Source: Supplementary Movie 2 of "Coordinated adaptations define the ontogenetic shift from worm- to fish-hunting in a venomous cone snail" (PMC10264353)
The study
The authors raise the marine cone snail Conus magus in the laboratory from egg capsules, through swimming larvae and metamorphosis, to bottom-living juveniles. They compare juveniles and adults in behaviour, in the anatomy of the venom apparatus and its hollow radular teeth, and in venom composition.

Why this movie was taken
It is part of the description of juvenile behaviour towards possible prey. It films one live, laboratory-reared juvenile, untreated, with a polychaete worm of the family Syllidae. It is a single-panel colour view through a round microscope field with a dark surround; there is no stain or fluorescent marker. Labels in about the first 4 s point out the syllid, the snail's rostrum (the sheath around the proboscis) and its foot. The age of this juvenile is not given; others in the study had shells about 1.7 mm long. No scale bar or clock is visible in the frames supplied, and frame interval and playback speed are not stated.

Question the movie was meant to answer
How does a juvenile behave towards a worm, what do its rostrum and foot do, and what happens to the worm?

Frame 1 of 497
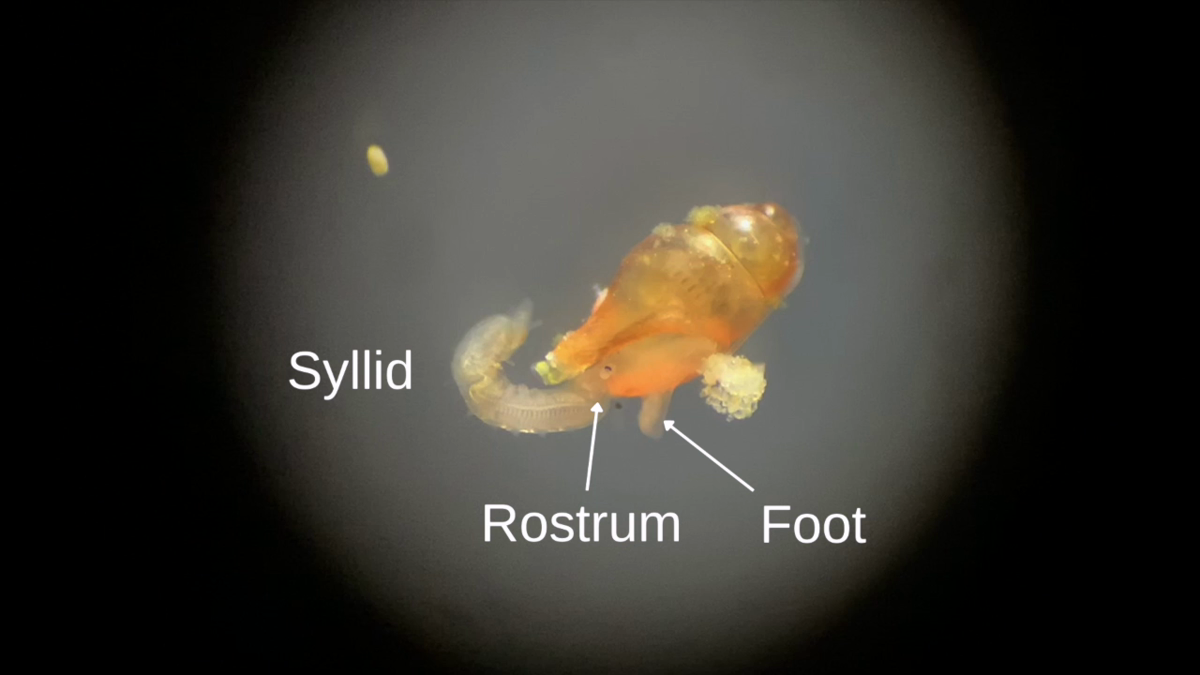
A juvenile *Conus magus* already has a syllid worm at its mouth when the clip opens, so any search, approach or venom strike came earlier and is not seen here. One end of the worm meets the labelled rostrum beneath the snail's eye and siphon, and its outline is lost there. The rostrum probably grips or has begun to engulf that end, though one frame cannot separate this from overlap. The rest of the worm curves free in front of the snail, its body wall intact, with repeated segments and the midline visible through translucent tissue. Whether it is paralysed cannot be judged from a still.

In cone snails generally, chemosensory cues guide the proboscis to prey. A hollow radular tooth then injects venom peptides made in the venom duct and propelled by a muscular bulb, many of them acting on ion channels and receptors in nerve and muscle. The extensible rostrum then takes in the prey whole. Adult *C. magus* hunt fish, so a juvenile handling a worm bears on whether diet and venom change with development.

The foot is extended as a narrow lobe behind the head, not spread as a crawling sole; it may be bracing the snail or reaching toward the prey. The coming frames can test whether the worm resists, and how rostrum and foot share the handling.

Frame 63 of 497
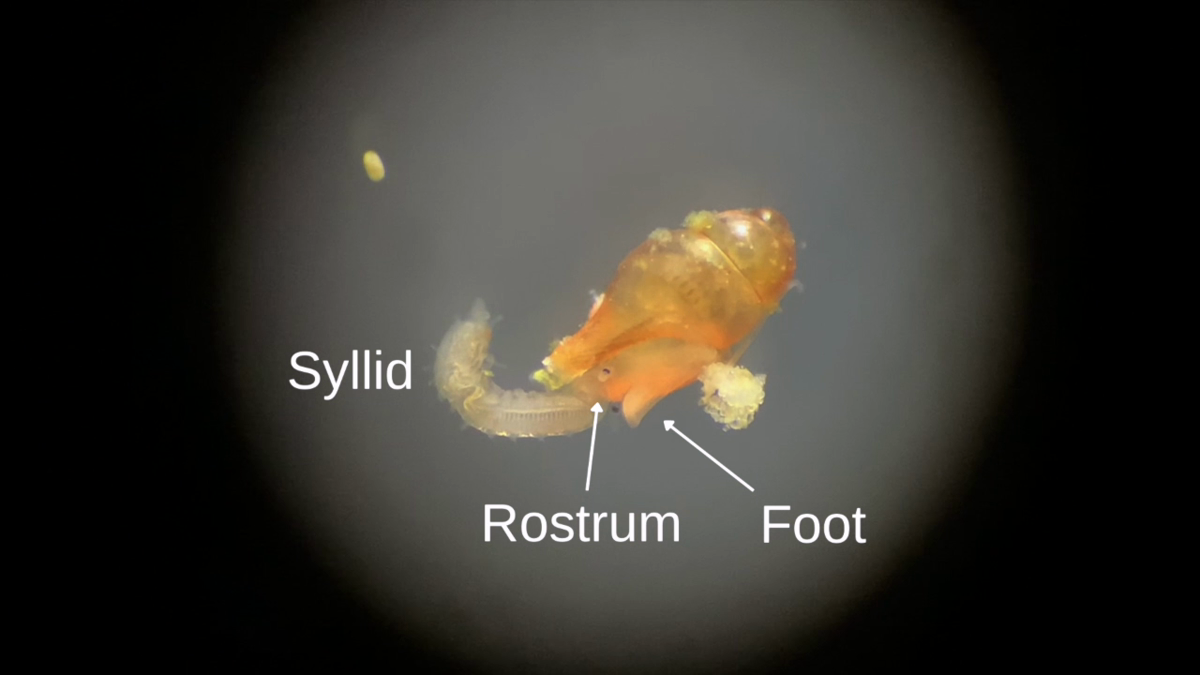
The juvenile keeps its rostrum on the worm while the foot swings forward beneath the head, toward the place where rostrum and worm meet. Most of the swing comes early; the foot then shortens and broadens against the body and ends just behind the rostrum, not yet clearly touching the worm. This favours reaching toward the prey over bracing, though a simple postural adjustment remains possible. Gastropod feet can bend and shorten this way because crossed muscle fibres work against tissue and blood of nearly constant volume.

The syllid's free end uncurls away from the siphon, while the part at the rostrum stays put, so it is probably held there. The worm shows no vigorous writhing or pulling away. Its slow opening could be muscle relaxing under venom, weak remaining movement, or passive drift, and the frames cannot separate these. No clear length of worm has disappeared into the rostrum, so the snail seems to be holding it rather than visibly swallowing.

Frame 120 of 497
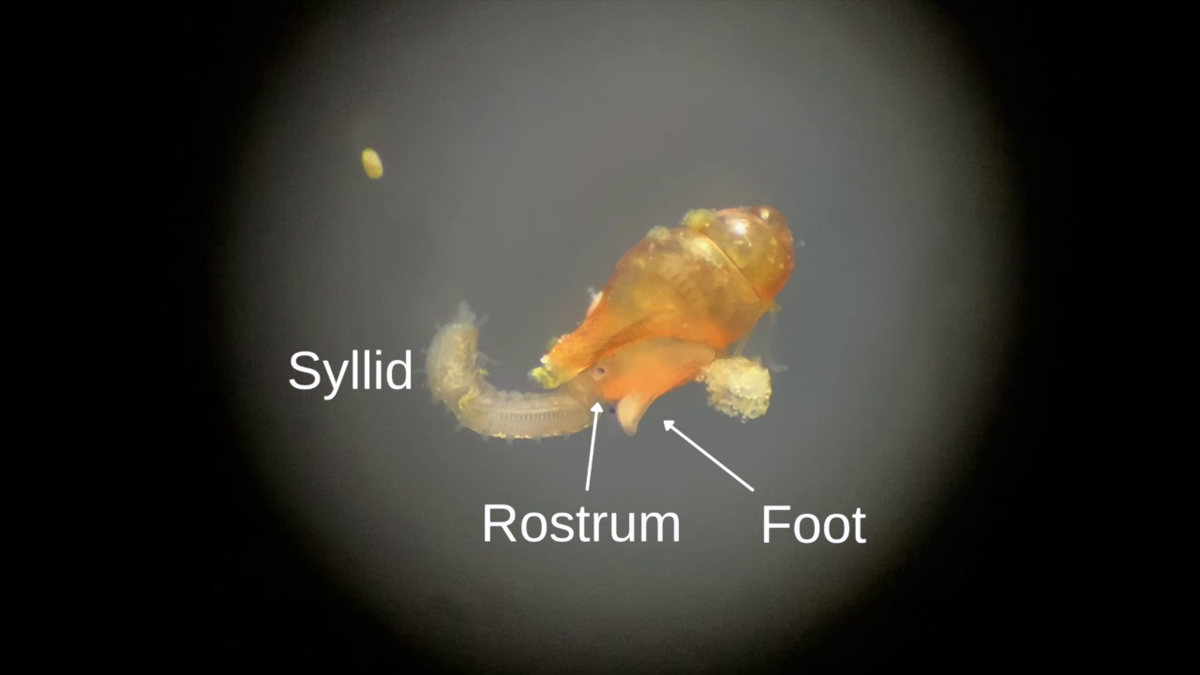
The juvenile keeps its rostrum on the worm, and the two change little together: the covered end stays put and no further length of worm clearly disappears. Swallowing is either stalled or too slow to see here. In adult cone snails the rostrum can hold prey for some time before engulfing it, and this pause could be that phase.

The foot first stays short against the body, then late in the interval lengthens again into a narrower lobe pointing away from the shell. It does not close on the worm, so the earlier reading of a reach toward prey is weakened; the foot may be probing or adjusting posture. A small dark spot between foot and rostrum is probably the snail's second eye.

The syllid's free end opens only slightly more, and its segments show no obvious waves of contraction. That fits venom paralysis, but a worm already weak or simply inactive would look the same, and no sting has been seen.

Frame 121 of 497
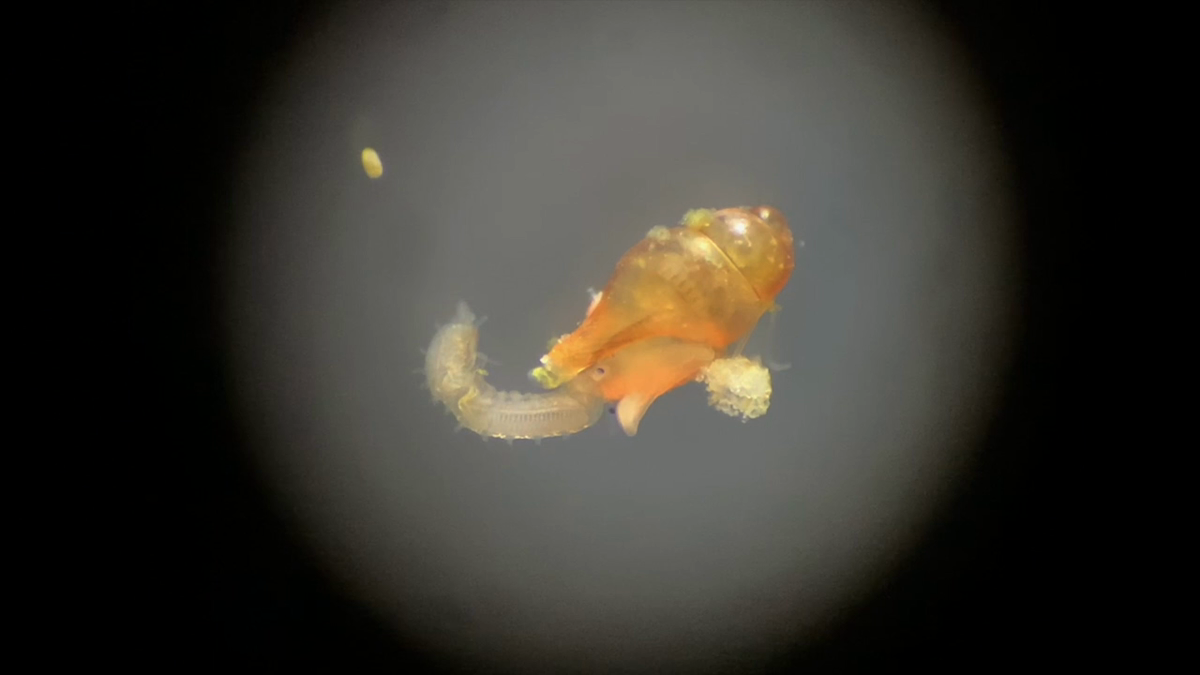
The juvenile and syllid hold the same posture across this single-frame step: the rostrum stays on the worm, the foot remains a narrow lobe, and the worm's free end keeps its curve. One frame is too short to judge swallowing or paralysis.

With the labels gone, the contact zone is easier to read. The worm's held end is not simply lost at the snail's head, as the first note suggested. A dense, finely cross-ribbed body inside the worm ends there in a rounded margin, with a thin, clear rim of tissue around it that continues toward the snail's head below the eye. The ribs are too close together to be body segments: about six fit between neighbouring long appendages on the worm's lower edge. They more likely belong to an internal muscular organ.

The glinting bristle bundles and side appendages of the worm stop where the clear rim starts. The rim could therefore be rostrum wall stretched thin over the worm, which would mean engulfment has already begun, or it could be the worm's own body wall beyond its gut. If it is rostrum and swallowing continues, its edge should creep along the worm toward the free end.

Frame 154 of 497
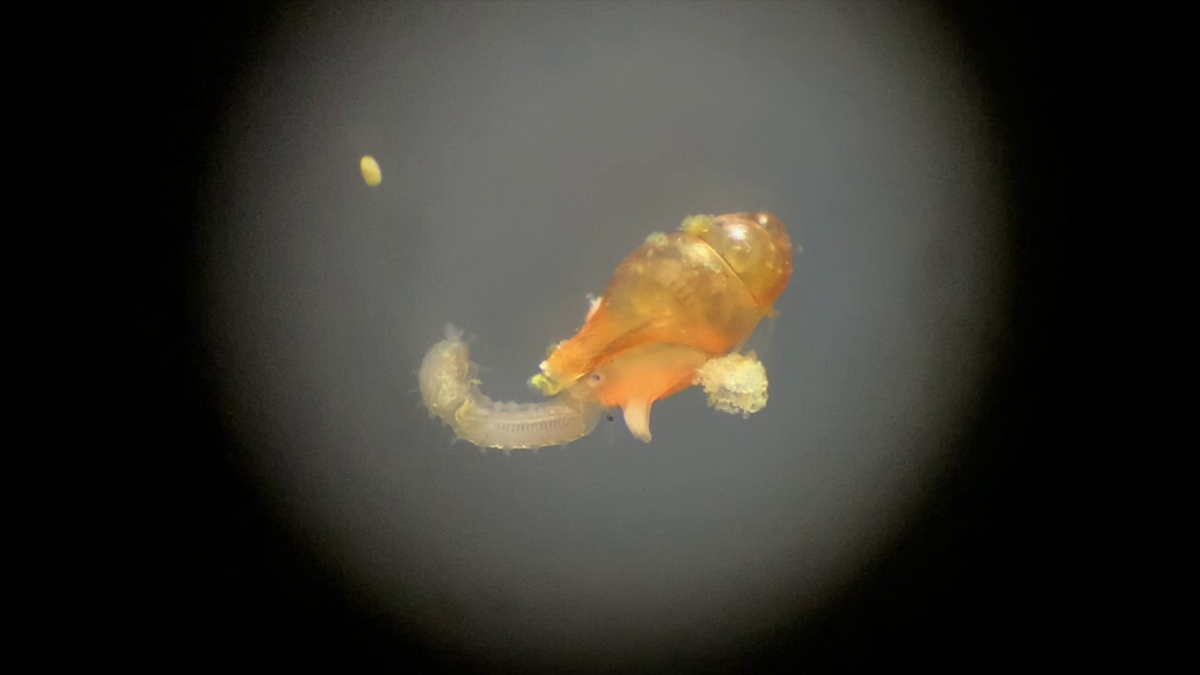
The juvenile keeps hold of the worm while its foot does most of the moving. The narrow lobe swings steadily backward, its tip bending away from the rostrum and prey. Nothing here shows the foot helping to push the worm in, so postural adjustment or probing now fits better than prey handling. The foot and the prey end are moving separately, as expected if different muscles control the foot and the rostrum.

The syllid's free end sinks gradually and tilts slightly outward, while its held end stays with the snail's head. This slow, smooth settling, without writhing, fits loss of muscle tone, perhaps from venom, but weak contraction or tilting out of focus could also shorten the visible end. The eye and worm appear to edge forward together relative to the siphon; the shift is small, but it supports real attachment over simple overlap.

The clear rim at the held end has not crept along the segments, so engulfment remains unproven, and any swallowing is too slow to detect.

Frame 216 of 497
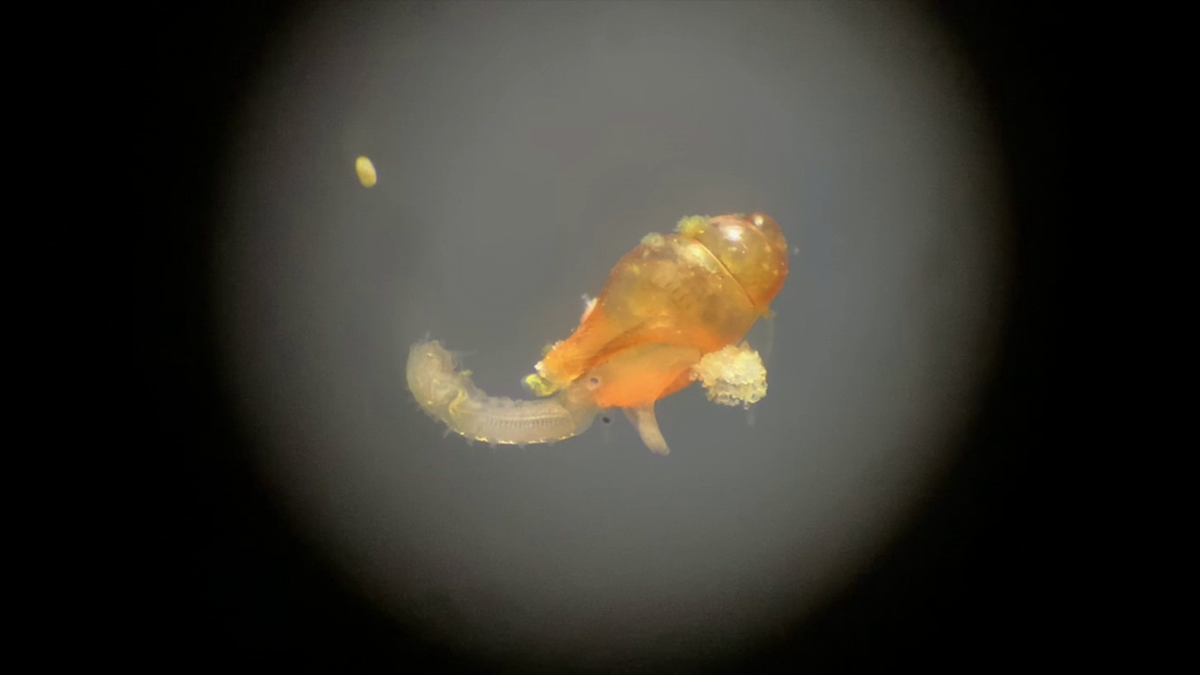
The juvenile still holds the syllid without visibly drawing it in, while the worm's bend opens in view and its free end also turns out of the viewing plane. The free part leans outward by roughly 17 degrees, but the pale tip beyond it shortens until only a few fine appendages show at its end. The worm is therefore tilting in depth as well as uncurling, and the straightening cannot be taken at face value. An annelid does uncurl when longitudinal muscle on the inside of the bend slackens and body-fluid pressure and the elastic body wall take over, and venom could cause that; a weak active bend in depth remains possible. The segments show no contraction waves or struggling.

The clear rim around the held end lies just ahead of the two apparent eyes, where a cone snail's rostrum emerges between its tentacles. This favours rostrum wall over worm tissue, so the end is probably already enclosed. The worm's gut loop keeps the same distance from the snail's far eye, which suggests gripping rather than measurable swallowing.

The foot lengthens, thins and bends farther from the prey, probably by squeezing its constant-volume tissue, again without helping to handle the worm.

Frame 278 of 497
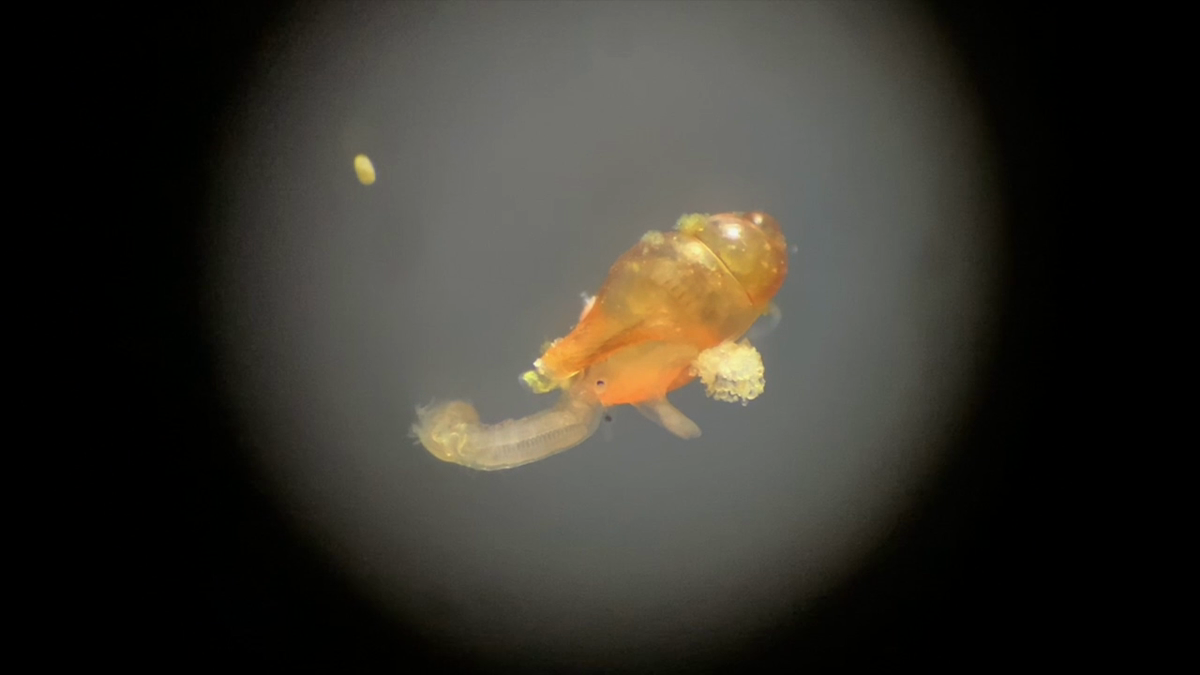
The juvenile begins to turn and roll its head, and the gripped worm goes with it. The near eye slides away from the siphon and the two eyes draw slightly closer together in view, as the worm's held half swings downward from the mouth by about 20 degrees. Head and prey moving in step is good evidence of attachment. It also means the swing need not come from the rostrum bending alone. The bright line beside the worm's ribbed organ fades, and the bright points and small projections along its lower edge disappear, mostly midway through the interval, as expected if the worm is being rolled about its long axis.

The free part now points largely toward or away from the viewer: what looks like its rounded end is the bend, and the true tip is hidden. The last note's case for muscle relaxation is therefore weaker, though the worm could be bending or rolling itself.

The now smooth, clear margin could instead mean that rostrum has slid over the parapodia, the side appendages. The gut loop stays as far from the snail's head as before, so the worm has not been drawn inward, and no lip can be followed along it.

The foot sweeps farther back from the prey. A pale filament behind the shell also sweeps outward and then shortens, probably a small organism living on the shell.

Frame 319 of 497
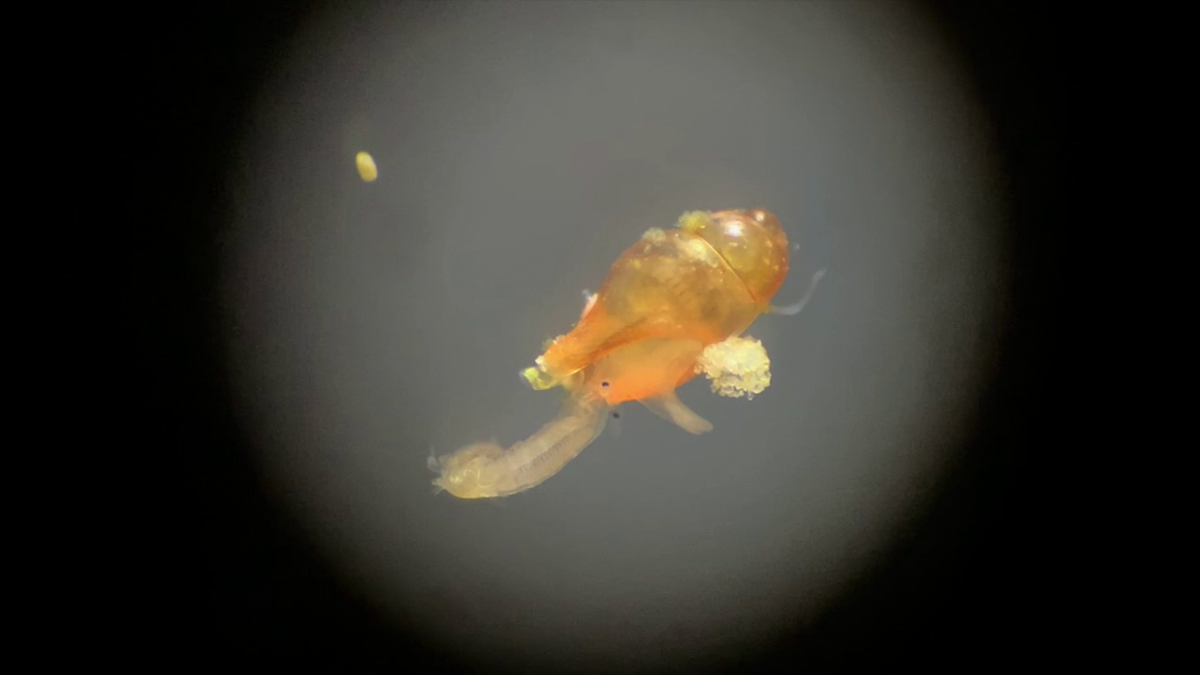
The juvenile keeps turning its head and lowers its prey farther, without swallowing more of it. The held half pivots by about another 20 degrees, quickly at first and then almost stopping, while the eyes close up a little more in view and then settle. The shared timing points to the head, with the rostrum bending at its base, as the main mover; a slackening worm settling under its own weight would explain the worm's fall but not the moving eyes. Pale folds become clearer just below the near eye. They are probably rostrum wall wrinkling as it bends, though the snail's proboscis or the enclosed end of the worm seen through that wall could look similar.

Small bumps, probably parapodia, and the first of a row of brown spots now show along the worm's upper margin. This favours continued rolling of the prey over the rostrum having slid across its side appendages. The gut loop still lies as far from the snail's head as before, and no contraction waves pass along the worm, so paralysis is plausible but unproven. The free part remains turned in depth, with its bend forming the rounded end that we see.

The foot stays turned back from the prey, its tip bending slightly outward. The filament behind the shell stretches out toward the foot side and then sweeps toward the apex, always from the same base, supporting a living hitchhiker.

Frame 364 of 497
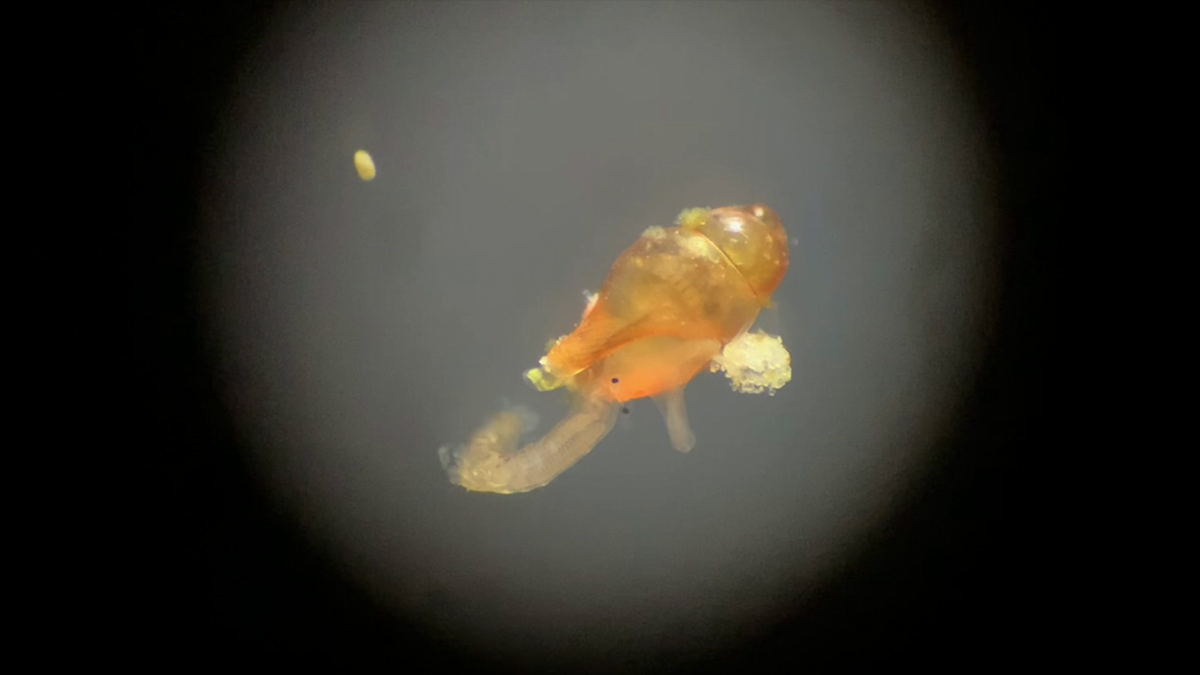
The syllid's free portion swings back into view and curls toward the snail's siphon, slowly at first and then more clearly, while its held half keeps its angle and only drifts slightly with the snail's head. The eyes hold their spacing, so the head is not rolling now, and such local bending is hard to explain by the rostrum swinging the prey from its base. The worm may still be shortening longitudinal muscle near the bend, which would mean paralysis is incomplete, if it has been stung at all. Some worm-eating cone snails have been seen trying to swallow worms directly, without a sting (PMC10892987). Elastic recoil, or a current turning the free part out of the depth in which it was hidden, could look similar.

The emerging end is pale and blurred, so it still lies at another depth. The rostrum shows no clear advance over the held part.

The snail itself is active: the rear of its soft body, carrying a lump of attached material, starts to stretch out from beneath the shell, most of it late in the interval. This is probably the back of the foot extending. The labelled foot lobe reverses its backward sweep and swings partway toward the prey without touching it, which fits probing or postural adjustment. The filament behind the shell sweeps toward the foot side, then drops from view.

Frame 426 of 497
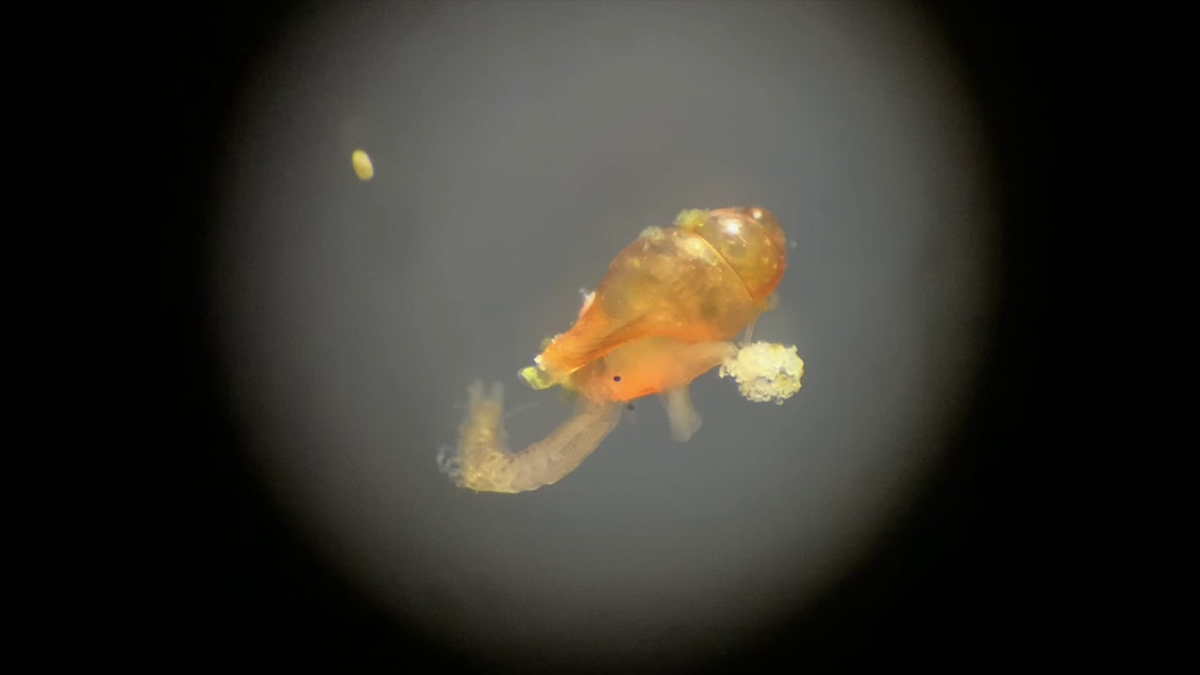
The syllid's free portion swings away from the snail's siphon, opening the bend it had just formed by nearly 30 degrees, while the gripped half barely moves. Most of the swing comes in the first half of the interval and then slows. The snail's eyes keep their spacing, so the head is not rolling the worm round. Movement confined to the bend, now in the opposite direction, suggests that residual muscle activity still shifts the free end, so paralysis is probably incomplete. Elastic uncurling, a current from the siphon or rotation in depth could also do this. The end sharpens into two blunt, pale projections, so this is the worm's true free tip; they could be tail cirri or head appendages.

The rostrum keeps its hold without advancing: brown spots on the worm near the bend stay the same distance from the snail's eye. A faint curved thread now crosses the gap between the worm's free part and the snail, clearest at the worm's side and fading before the snail's head. It is more likely a long worm cirrus than a tentacle, and is no evidence of a strike.

The foot lobe stops its swing, shortens and flares at its tip, still apart from the prey, while the rear of the body stretches out to its farthest from the shell.

